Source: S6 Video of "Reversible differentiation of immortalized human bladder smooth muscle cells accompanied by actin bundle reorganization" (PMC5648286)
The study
The authors immortalized primary human bladder smooth muscle cells with cyclin D1, mutant CDK4 and telomerase to make the line hBS11. They culture the cells in growth medium or in a low-serum differentiation medium (pmDM) and examine their actin, calcium signalling and ability to contract.

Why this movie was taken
It is one of a pair of live recordings of actin in cells given the calcium ionophore A23187 (5 µM), which raises intracellular calcium, at different times in differentiation culture. Here the cells were loaded with SiR-actin for 2 h on day 3, kept in pmDM, and treated on day 6. SiR-actin is a far-red fluorescent jasplakinolide probe that labels filamentous actin, shown here in greyscale (brighter means more label). Single panel, epifluorescence with Cy5 settings. The caption gives one frame every 30 s for 10 min, starting with the stimulation; the related figure legend says 5 s, but 21 frames fit 30 s. Printed scale bar 100 µm.

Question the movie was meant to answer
Do the labelled actin bundles or the cells change position, shape or brightness after A23187 at this stage of culture, and if so, where and when?

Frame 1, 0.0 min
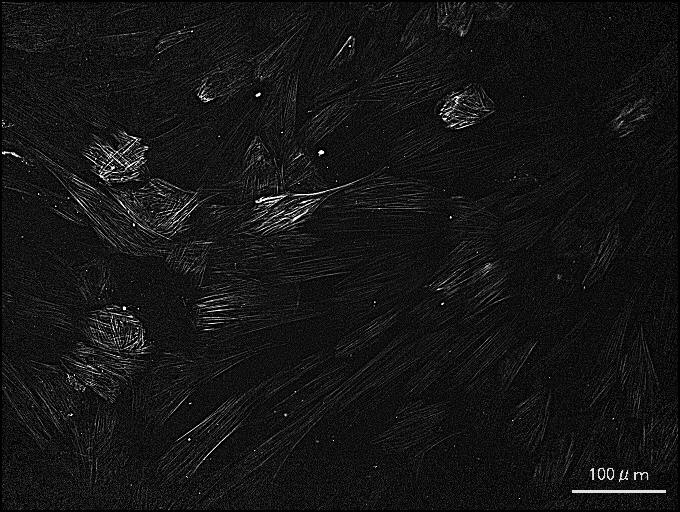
These bladder smooth muscle cells are at rest or only just meeting the ionophore, and they hold their filamentous actin in long, mostly straight bundles that probably carry tension. In smooth muscle generally, such bundles contain myosin II and are anchored to the substrate through adhesions. Rising calcium binds calmodulin, which activates myosin light-chain kinase, and phosphorylated myosin then pulls on actin. A23187 carries calcium across membranes without needing receptors, so it tests whether the contractile machinery downstream can respond after three more days in low-serum medium.

Most cells are elongated, and their faint parallel bundles run along the cell axis and line up with neighbours into sweeping tracts, as expected for a confluent muscle culture. A few compact cells, roughly 60 µm across, instead carry crisscrossed bundles that label more strongly. One cell near the centre has a thick, bright cable along its edge, possibly a tension-bearing margin. This unevenness may reflect differences in actin content, probe uptake or cell thickness, and dark areas may hold weakly labelled cells rather than none.

Contraction should show as bundles shortening or cell edges drawing inward. Firm adhesion could hide tension, and the jasplakinolide-based probe may itself stabilise filaments. One frame cannot show whether any response has begun.

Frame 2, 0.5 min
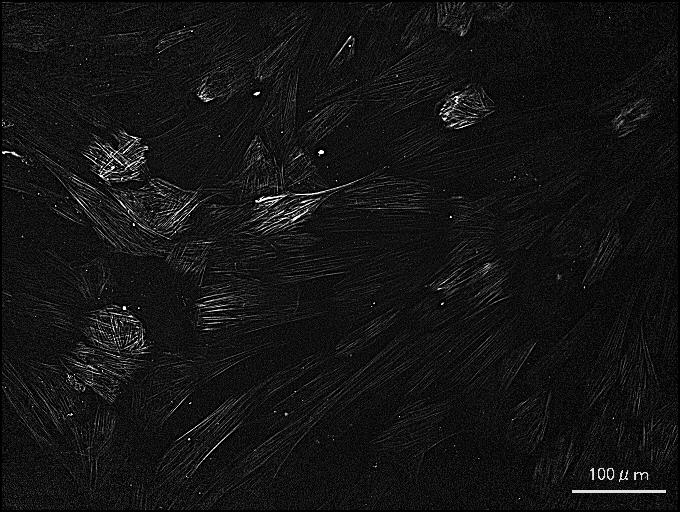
The cells have not visibly contracted in the first half minute. The crisscrossed bundles of the compact cells keep their spacing and crossing points, the neighbouring angular cell keeps its corners and straight edges, and the bright marginal cable keeps its length and curve. The long tracts also stay aligned, with no gap opening between cells. Some of the faintest bundles look slightly different, but the change is patchy and too small to separate from noise or a small focus shift, so it is not evidence of actin assembly or loss.

In other cells, A23187 usually raises calcium within seconds to a minute or so, and myosin phosphorylation follows quickly. Calcium is not measured here, so the ionophore may still be reaching the cells. Alternatively, myosin may already be pulling against adhesions that hold, raising tension without shortening the bundles. Stillness this early cannot distinguish between these.

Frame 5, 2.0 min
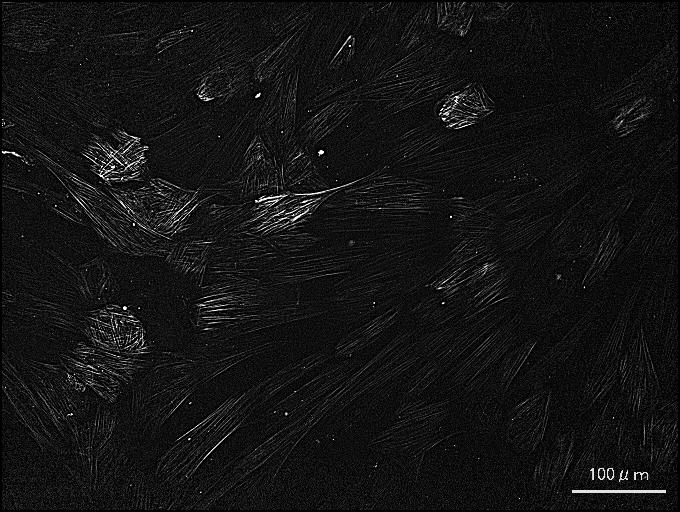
The cells still hold their shape and actin architecture two minutes after the ionophore, with no obvious shortening. The crisscrossed bundles in the compact cells keep their crossing points, the angular cell beside them keeps its corners, and the central cell's marginal cable has neither straightened nor drawn inward. The long tracts remain continuous, with no gaps opening between neighbours. Most of the sheet moves by less than 1 µm once drift is allowed for. Small brightness differences come and go without a consistent direction, so they do not show net actin assembly or loss.

Stillness at this point does not yet argue against a response. In the paired recording of more differentiated cells from day 12, most of the drawing-in comes only after about four minutes, so the ionophore may still be loading the cells or force may still be building. Myosin may also be pulling isometrically against firm adhesions, or generating too little force to shorten; the frames cannot separate these. High calcium can also activate filament-severing proteins such as gelsolin, but the persistent bundles argue against widespread dismantling so far. Stabilisation by the jasplakinolide-based probe could contribute to that persistence.

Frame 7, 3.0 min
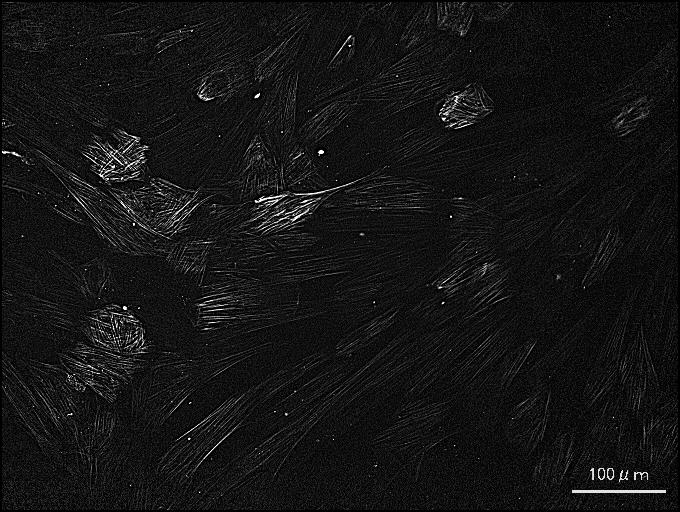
The sheet as a whole has not contracted by three minutes, but one or two cells may be starting to draw in. In the cell with short, oblique bundles beyond the central cable, both ends of the bundle group have crept toward each other by about 1-2 µm, as they would if the bundles were shortening against weak anchors. The pointed outer corner of the isolated compact cell has also moved inward by about a micrometre. These shifts are near the limit of what the frames resolve, so they need to continue before they can be called retraction.

Elsewhere the crisscrossed compact cell keeps its outline, the angular cell keeps its corners, and the long tracts show no gaps between neighbours. Any force from calcium-activated myosin there is being balanced, probably by adhesions, or is too weak to shorten the bundles. Labelling flickers slightly across the whole field rather than changing in particular cells, so it does not indicate severing or assembly of actin.

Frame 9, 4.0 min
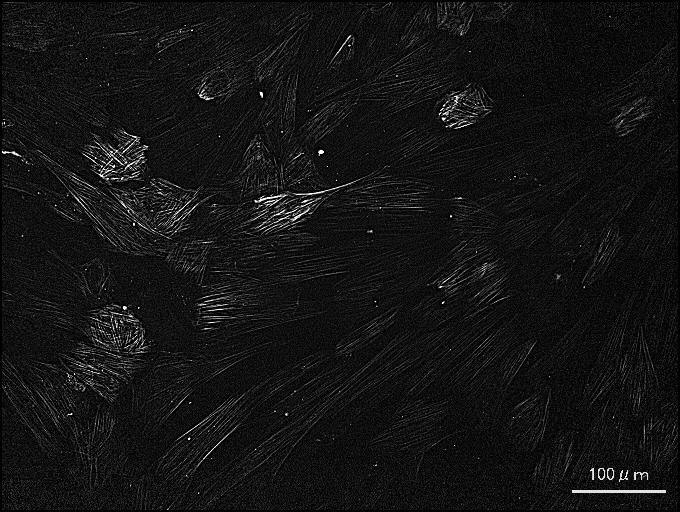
Most cells still hold still at four minutes, but two are now drawing in locally. In the oblique-bundle cell beyond the central cable, the bright bundle end has moved inward by about 1-3 µm since the start and the opposite end has come about 2 µm to meet it, so the bundles between are shortening slightly. The pointed corner of the isolated compact cell has retreated by 1-2 µm while its opposite side stays put. Neighbouring bundles do not follow, which rules out simple drift of the sheet. Myosin pulling on a weakly anchored end would produce this, but so would ordinary retraction of a motile edge.

The crisscrossed compact cell keeps its width and bundle crossings, the tract beneath the angular cell stays aligned, and the central marginal cable keeps its curve and length.

In other smooth muscle, calcium-driven myosin phosphorylation would normally have developed by now. Most of these cells may therefore be generating tension isometrically, or their contractile machinery may respond only weakly at this stage. Without calcium or force measurements, the movie cannot tell which.

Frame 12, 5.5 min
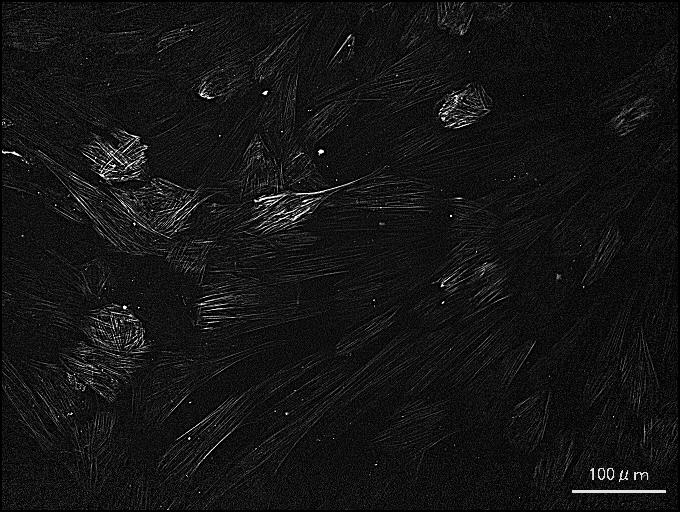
The oblique-bundle cell beyond the central cable now retracts visibly from one end. Its bright bundle end has moved another 2 µm or so inward since four minutes, and thin bundle ends that reached out beyond it are being pulled in faster, by about 4-5 µm over the same time. Ends that come in while staying joined to their bundles fit adhesions letting go under tension, with the actin drawn back rather than dissolved. Calcium-activated myosin could supply the pull, but a motile cell withdrawing its edge could look the same. The cell's other end has almost stopped moving, so the shortening is now one-sided.

The small oval cell's actin-rich edge has also begun to move inward, by 1-2 µm, and the isolated compact cell's corner continues its slow retreat. The rest of the sheet stays in place: the crisscrossed compact cell keeps its gap from the angular neighbour, and the central marginal cable keeps its curve and both its ends.

Slow shortening is therefore occurring in a few cells, not across the culture. The intact bundles still give no sign of widespread calcium-driven severing, although the jasplakinolide-based probe may be helping to preserve them.

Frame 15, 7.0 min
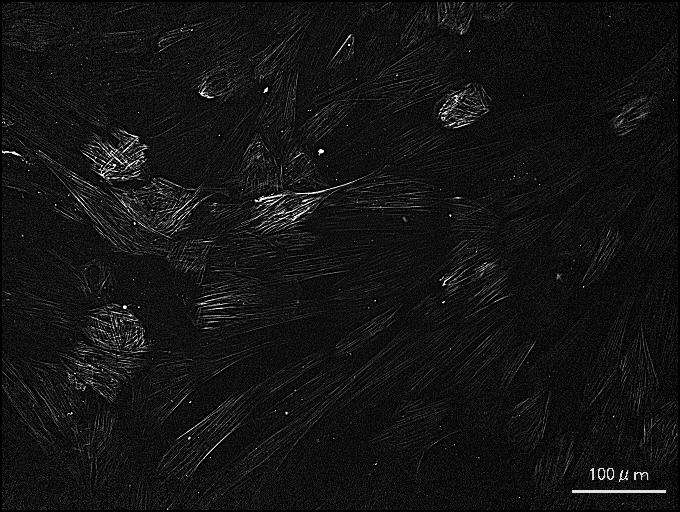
The oblique-bundle cell keeps drawing its weakly held end inward. Its thin outer bundle ends have been pulled in by roughly another 4 µm since 5.5 minutes and now lie close against the main bundle end, which has itself moved about 2 µm further. The gathered ends look compact and bright there, probably because bundles are crowded together rather than because new actin has formed. The opposite end of the cell stays nearly still, so it probably serves as the anchor toward which the cell shortens.

The oval cell's edge and the isolated compact cell's corner also continue inward, each by less than a micrometre or so. Elsewhere the crisscrossed compact cell keeps its bundle crossings, and the central marginal cable keeps its curve.

Delayed, local shortening is now clear, but most of the culture still shows none. That fits either isometric tension held by stronger adhesions or weak activation of myosin in the still cells. Without calcium or force measurements the movie cannot choose between them, and it cannot show that the ionophore caused the retraction.

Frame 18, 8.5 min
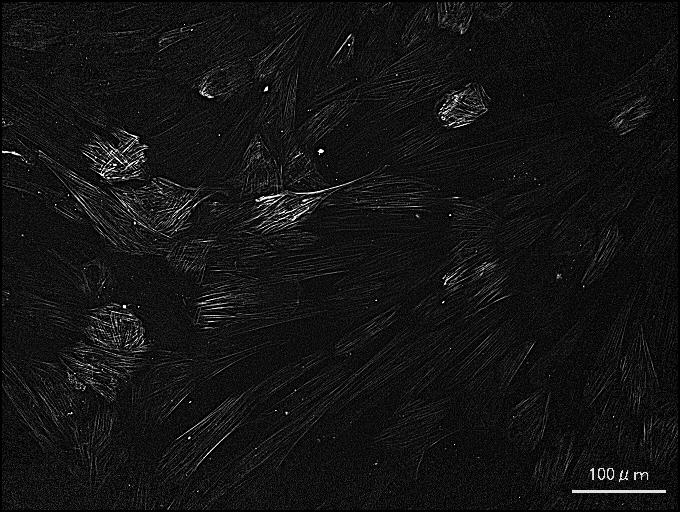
The same few cells go on retracting between 7 and 8.5 minutes while the rest of the sheet holds. The oblique-bundle cell's main end comes in by about another 1.5 µm, a little more slowly than before, with its thin outer ends now gathered against it. The isolated compact cell's corner and the oval cell's edge each retreat by roughly another micrometre. Steady movement over several minutes favours sustained pulling or edge withdrawal over a brief twitch.

The paired compact cells keep their shared boundary and bundle crossings, and the central marginal cable keeps its curve. Where bundle ends stay put in these cells, the anchors are holding: if myosin is pulling, the adhesions are probably bearing the load; otherwise it may be only weakly activated. The different behaviour of neighbouring cells may therefore come from differences in adhesion as much as in contractile strength. Widespread filament severing remains unsupported, with the caveat that the jasplakinolide-based probe may protect the filaments.

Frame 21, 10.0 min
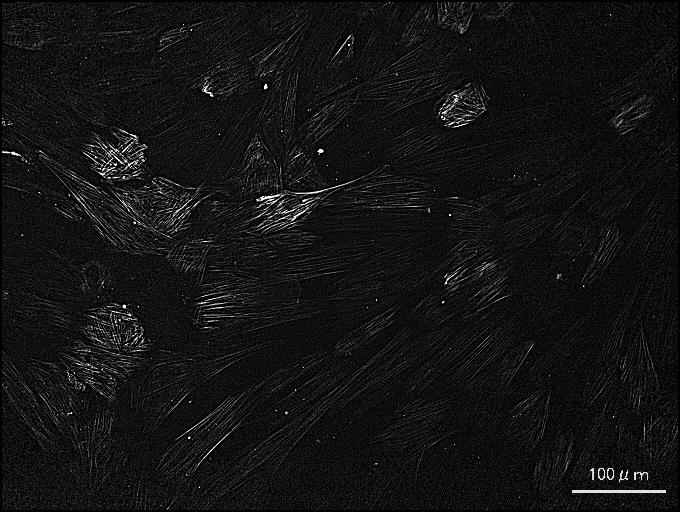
The cells finish the ten-minute recording without a coordinated contraction, and their main actin bundles are still in place. The crisscrossed compact cell keeps its bundle crossings, and the long tracts and central marginal cable hold their lines, although the cable's free end may have moved in by 1-2 µm.

The few retracting cells continue. The oval cell's bright, actin-rich edge creeps inward until 9.5 minutes, then jumps about 3 µm in the last 30 seconds and becomes shorter and hooked. A slow pull followed by a sudden step is what one would expect if a loaded adhesion finally gave way, though the movie does not show adhesions. The oblique-bundle cell's main end comes in by about another micrometre, slowing, and the isolated compact cell's corner by about 1-2 µm. Neighbouring bundles do not follow, so this is local retraction rather than tissue-wide shortening.

At this stage, then, the recording shows gradual drawing-in of a few cells and no widespread loss of labelled actin. Isometric tension, weak myosin activation and limited calcium entry all remain possible in the still cells without calcium, phosphorylation or force measurements, and the probe may also be stabilising the filaments.

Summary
These bladder smooth muscle cells hold filamentous actin in bundles that probably bear tension. Calcium entering through A23187 should, through calmodulin and myosin light-chain kinase, make myosin pull on them, and adhesions decide whether that force becomes shortening. From 0 to 10 min the sheet did not contract together: the long tracts, central marginal cable and most crisscrossed compact cells kept their layout, typically within 1-3 µm after slow drift is allowed for.

A few cells drew in locally. In the oblique-bundle cell beyond the cable, the bright bundle end moves inward by 7-10 µm, starting within the first few minutes and fastest from about 4 to 7 min, when thin outer bundle ends are pulled in against it; its other end moves about 3 µm, mostly early. The isolated compact cell's pointed corner retreats steadily by about 4-7 µm. The small oval cell's edge creeps in from about 4 min, then steps about 3 µm at 10 min. Neighbours barely move, so sheet drift does not explain these shifts. Most cells may be pulling isometrically or responding weakly, and the probe may stabilise their filaments, as jasplakinolide derivatives such as SiR-actin are known to do (PMC12684325).

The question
The movie answers most of it. Most bundles and cells do not visibly change position or shape. The exceptions are local and gradual, best seen by comparing 0, 4, 7 and 10 min. Brightness varies by a few per cent across the whole field without a trend in any cell, so net actin gain or loss is not shown. The paired day-12 recording makes the contrast clear: there, about two thirds of the tracked areas have moved more than 4 µm by 10 min, mainly after 4 min, and gaps open between cells; here only about one area in sixteen has, mostly in the cells named above. So the ionophore treatment can produce strong drawing-in, and this culture, at day 6, shows little. With one field per stage, and no pre-stimulation frames, vehicle control or calcium signal, I cannot say that A23187 caused the local retractions, or whether the still cells received calcium.

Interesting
1. Retraction is confined mainly to one side or end of a few cells. Their adhesions may be weaker there, or this may be ordinary motility. The oval cell's final step looks like an anchor giving way. I am confident of the inward shift, but not of its cause. Imaging paxillin with actin, with vehicle and myosin-inhibitor controls, would test this.

2. Compact cells with crisscrossed bundles sit among aligned, elongated cells. They could be less differentiated, or simply more spread or better loaded with probe. The difference in architecture is clear, but its meaning is a guess. Phalloidin with calponin and smooth muscle myosin staining in the same cells would help.

3. The central marginal cable keeps its smooth curve, with its free end moving by no more than about 2 µm, late in the recording. It may be a contractile arc balanced between strong anchors. Its stability is clear; its tension is not. Laser cutting would reveal tension through recoil, and traction force microscopy during A23187 would show whether force rises without shortening.

